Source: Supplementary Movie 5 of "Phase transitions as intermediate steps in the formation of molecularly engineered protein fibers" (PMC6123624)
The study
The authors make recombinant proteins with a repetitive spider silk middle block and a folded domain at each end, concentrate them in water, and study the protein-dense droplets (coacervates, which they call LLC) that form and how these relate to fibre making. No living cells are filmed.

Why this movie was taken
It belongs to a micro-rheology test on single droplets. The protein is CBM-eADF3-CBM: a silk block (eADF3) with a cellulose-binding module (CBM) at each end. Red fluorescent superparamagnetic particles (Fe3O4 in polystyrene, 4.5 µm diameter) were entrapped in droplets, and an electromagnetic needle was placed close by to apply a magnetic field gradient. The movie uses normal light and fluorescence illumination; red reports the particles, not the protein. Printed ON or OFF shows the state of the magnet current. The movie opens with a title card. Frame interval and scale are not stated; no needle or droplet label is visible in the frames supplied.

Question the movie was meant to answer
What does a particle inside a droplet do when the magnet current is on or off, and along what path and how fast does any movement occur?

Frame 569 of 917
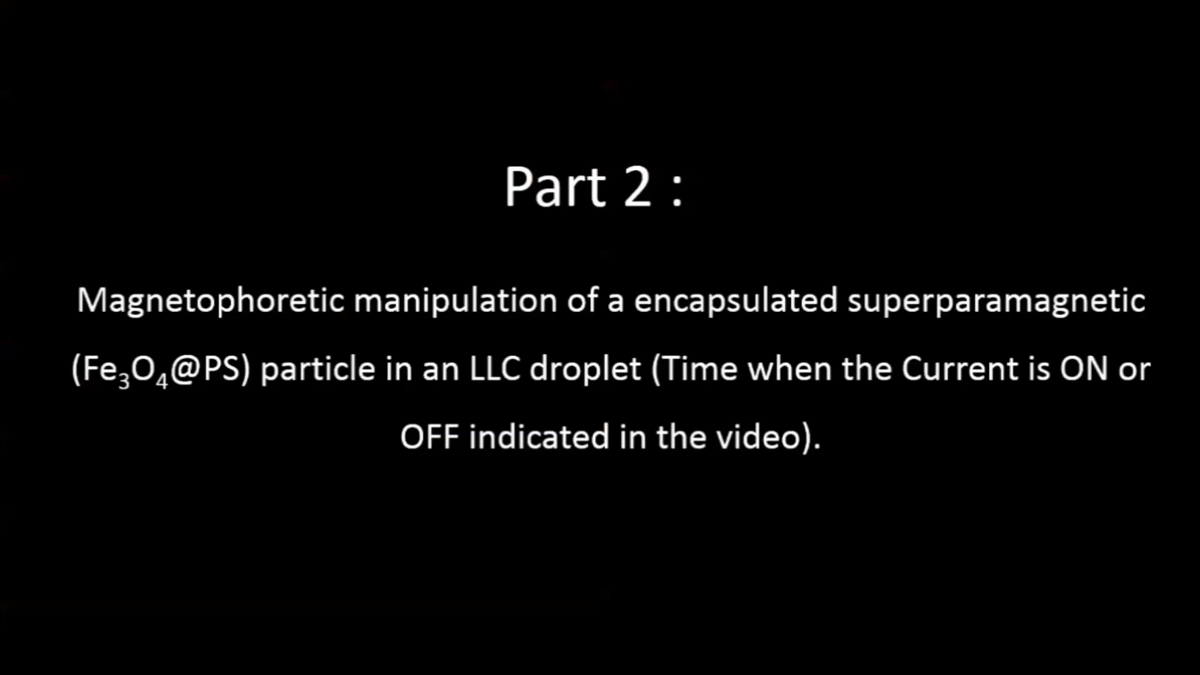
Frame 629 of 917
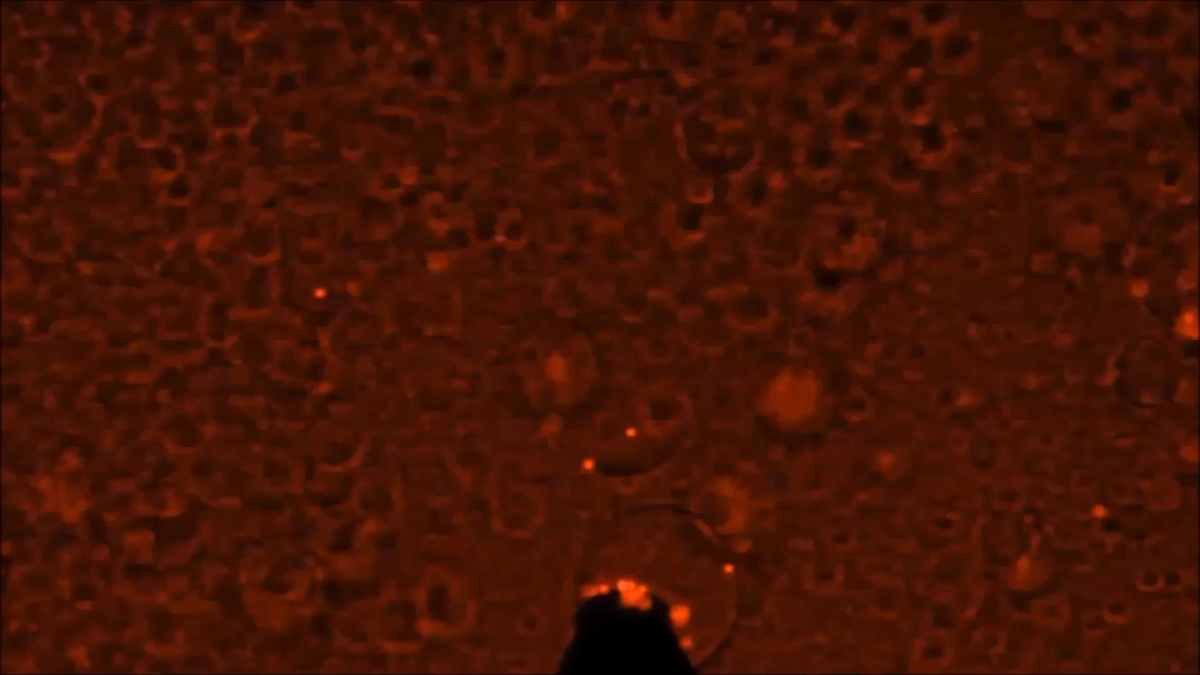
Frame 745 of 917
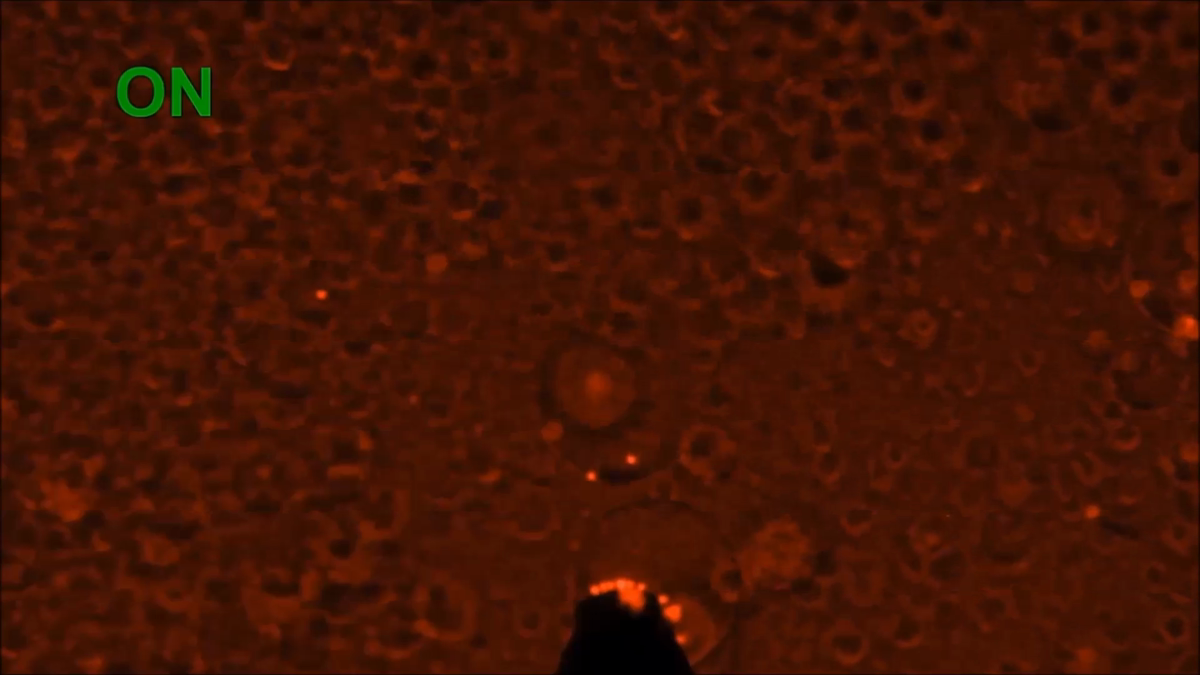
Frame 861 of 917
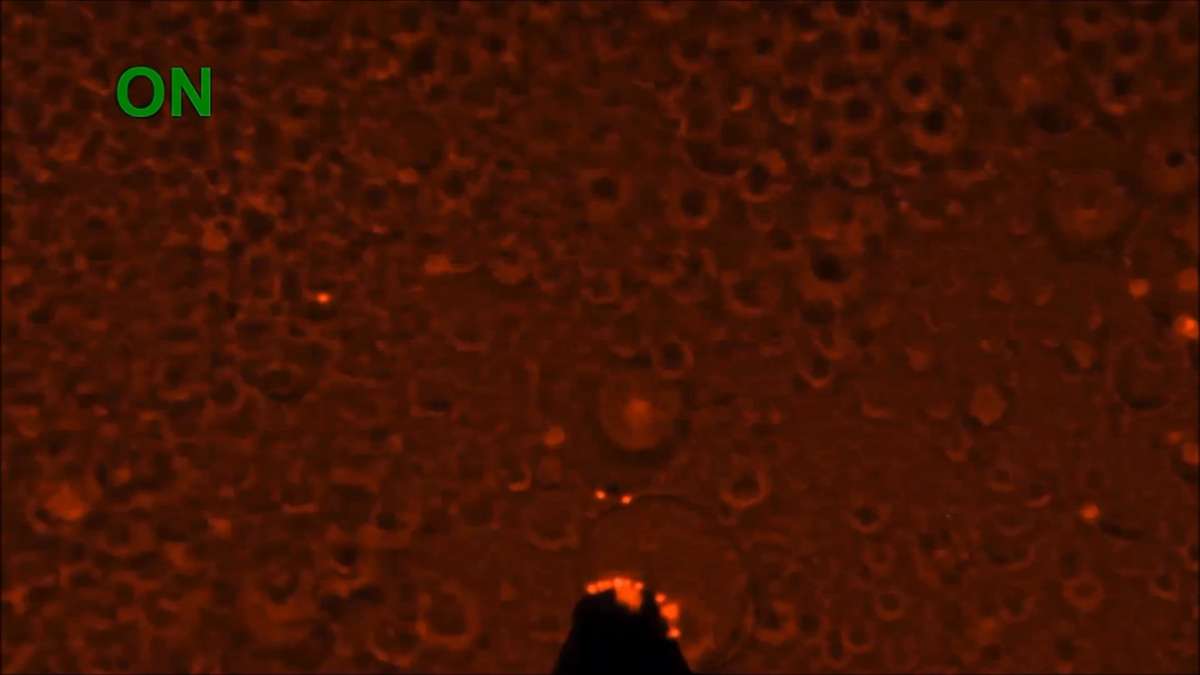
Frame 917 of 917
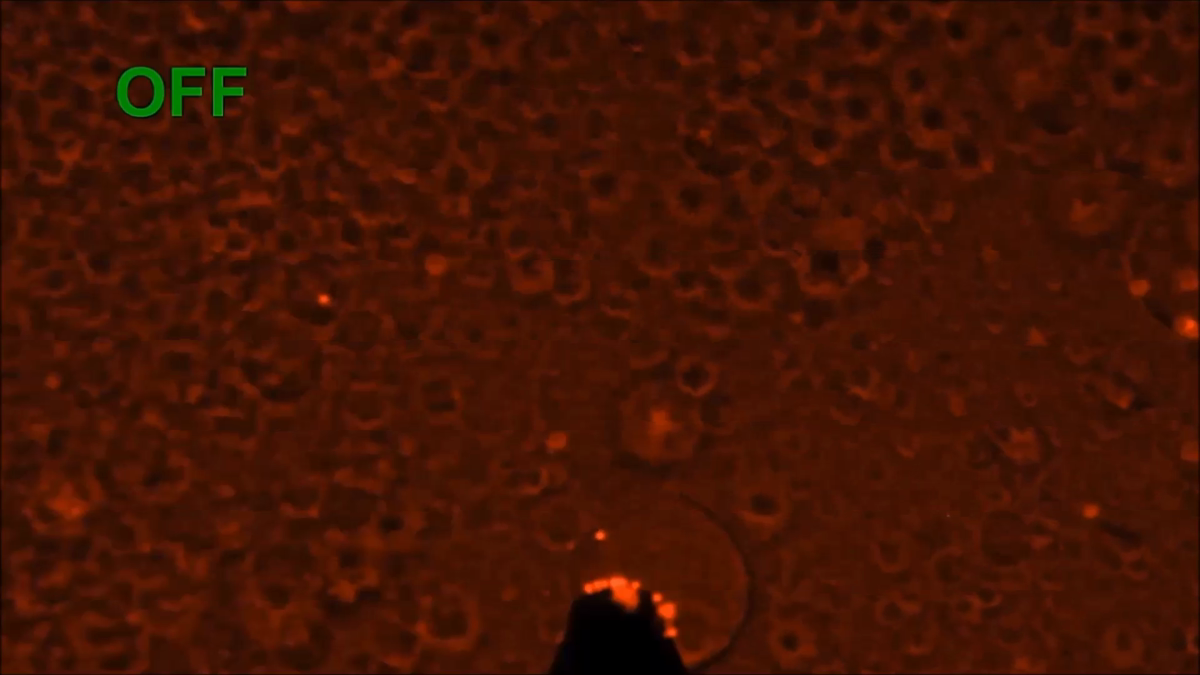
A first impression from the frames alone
Recoil depends on position and on the interface: the edge particle springs back at OFF, the inner one does not, and the recoil is gone after the outlines open. Seen: during the first OFF (about 771-809) the inner particle stays put, while the edge particle gives back part of its advance and the rim retreats slightly. In the last OFF (from about 901) the edge particle stops without returning toward its earlier place. Known: a superparamagnetic particle in a simple liquid should stop when the force ends, whereas a deformed interface or an elastic layer pulls back. Inference: recoverable stress sits at the droplet surface rather than in the silk interior, and disappears once that surface opens. Interfacial tension is the simplest source; a protein skin is also possible. This separates surface mechanics from bulk mechanics, which matters for fibre drawing. The displacements are small and the inner particle was already near the rim.

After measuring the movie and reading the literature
Bead at silk droplet's edge springs back
In one magnet-off interval, one bead at the edge of a silk-protein droplet sprang back by about a quarter of the distance it had been pulled while one bead deeper in the same droplet simply stopped, which weak surface tension could explain but this film does not prove.

The central claim rests on one edge bead, one inner bead and one usable magnet-off interval. Within that limit, what the first reader saw is real.

Two magnetic beads share one silk-protein droplet, one inside and one at its lower left edge. Under the first current pulse the inner bead glides at 11-14 px/s, as in a viscous liquid. The edge bead jumps 3.6 px in about a quarter of a second, then creeps at 3.65 px/s. When the current stops, the inner bead halts: 0.06 px in 16 frames. The edge bead turns back, losing 3.57 px of its 14.92 px advance, with a time constant of 0.64 ± 0.06 s. The needle tip is still to about 0.1 px. Among 24 well-tracked features, 8 were advancing toward the needle and only this bead then retreated; in poorer tracks a few others did too.

The cause is not tested. A bead caught on a soft surface should behave this way, and the paper's viscosity, tension and force predict micrometre recoil over roughly a second. But that range is wide, the tension was calculated from the viscosity measured in this type of test, and the published length scales disagree about twofold. The droplet rim, which should follow the bead, first advances another 0.5-1.4 px and retreats only later, by a net 0.8-1.1 px. That counts against a simple local recoil of the interface. Pinning of the droplet, a tether, or a protein skin remain possible.

The last part of the claim is weak. In the final OFF the edge bead gives back 0.4 px and then slides sideways, but the outlines have merged and the film ends after half a second. The jump was already missing in the second pulse, when the bead moved about three times faster, so its response changed before any visible opening. The inner bead also creeps 1.2 px toward the needle late in the first OFF, as the paper's plot hints.

The paper tracks only the inner bead and treats it as viscous; the edge bead is visible in Fig. 6b but unanalysed. Pulling beads against condensate surfaces is established with optical tweezers (PMC8514506). What is left is a single, unrepeated record of recoil at the edge of a silk coacervate: most likely ordinary surface tension, and a warning that an edge bead treated as an inner one would give an apparent viscosity roughly three to four times too high (inference from the speeds in this one droplet).

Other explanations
1. Recoil of a pinned whole droplet, or a tether of the edge particle to glass or outer material (about 20%). For: the left-margin blob also retreats (-1.6 to -2.7 px), and the rim does not follow the particle at once. Against: the inner particle does not recoil with it. Pinned-droplet recoil could still be capillary in origin.

2. Elastic protein skin (about 10%). For: this group reports an elastic skin of its silk protein at a water-air interface (PMC8348448). Against: tension accounts for size and time to order of magnitude, and 76% of the advance was not recovered. Not excluded.

3. Bulk viscoelasticity of the interior (about 5%). Against: the inner particle has no jump and moves at most 0.06 px in 16 frames while the edge particle returns 2.3 px. Caveat: a 3.5 px, 0.6 s recoil injected into the inner track was detected but fitted as 2.3 px and 0.26 s, because of late forward creep.

4. Stage, needle or codec artefact (under 3%). Against: needle tip about 0.1 px; stuck particle opposite in sign; smooth course between refreshes; inner position unchanged at refresh frame 781.

5. End of the dipole force between the particles (under 3%, inference). Against: recoil lies mainly along the needle axis rather than along the pair; a rough estimate is a fraction of a piconewton.

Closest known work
Nearest opened: PMC8514506. Optical tweezers on condensates measure bulk moduli with an inside bead, and interfacial tension by stretching droplets or pulling a bead from inside until it ruptures the surface. Same: a bead loads a condensate surface against tension, separately from interior rheology. Differs: other molecules, tension about 40-70 times higher, optical force; no inner-versus-edge release comparison in the passages read. Left as new: one release-and-recoil record of an edge bead, beside one non-recoiling inner bead, in a silk coacervate.
PMC6123624 (source, read by passages): same recording, inner particle only.
PMC8348448 (opened): elastic skin at the water-AIR interface of pendant silk-protein drops; different interface and longer times.
PMC9306657 (not opened): membrane formation on alginate/silk coacervates.
PMC10191439 (not opened): stress granules need bending elasticity beyond tension.

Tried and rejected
Patch phase correlation for drift: recovered an injected -3.3 px shift in most patches but not in the needle patch (-1.15) and less well in small ones; real patches mix many moving droplets, so only stuck objects were used. 'far458' track drifted off target and was discarded. Ring-droplet track failed (NCC 0.3-0.6). Feature survey: strong unrelated flow at right, so 'no drift anywhere' cannot be claimed. Rim as independent proof of recoil: rejected, since it lags the particle. My earlier rim retreat of 1.3-1.9 px was measured from its late peak; from the switch it is 0.8-1.1 px. Movie 1 for repeats: no usable test.

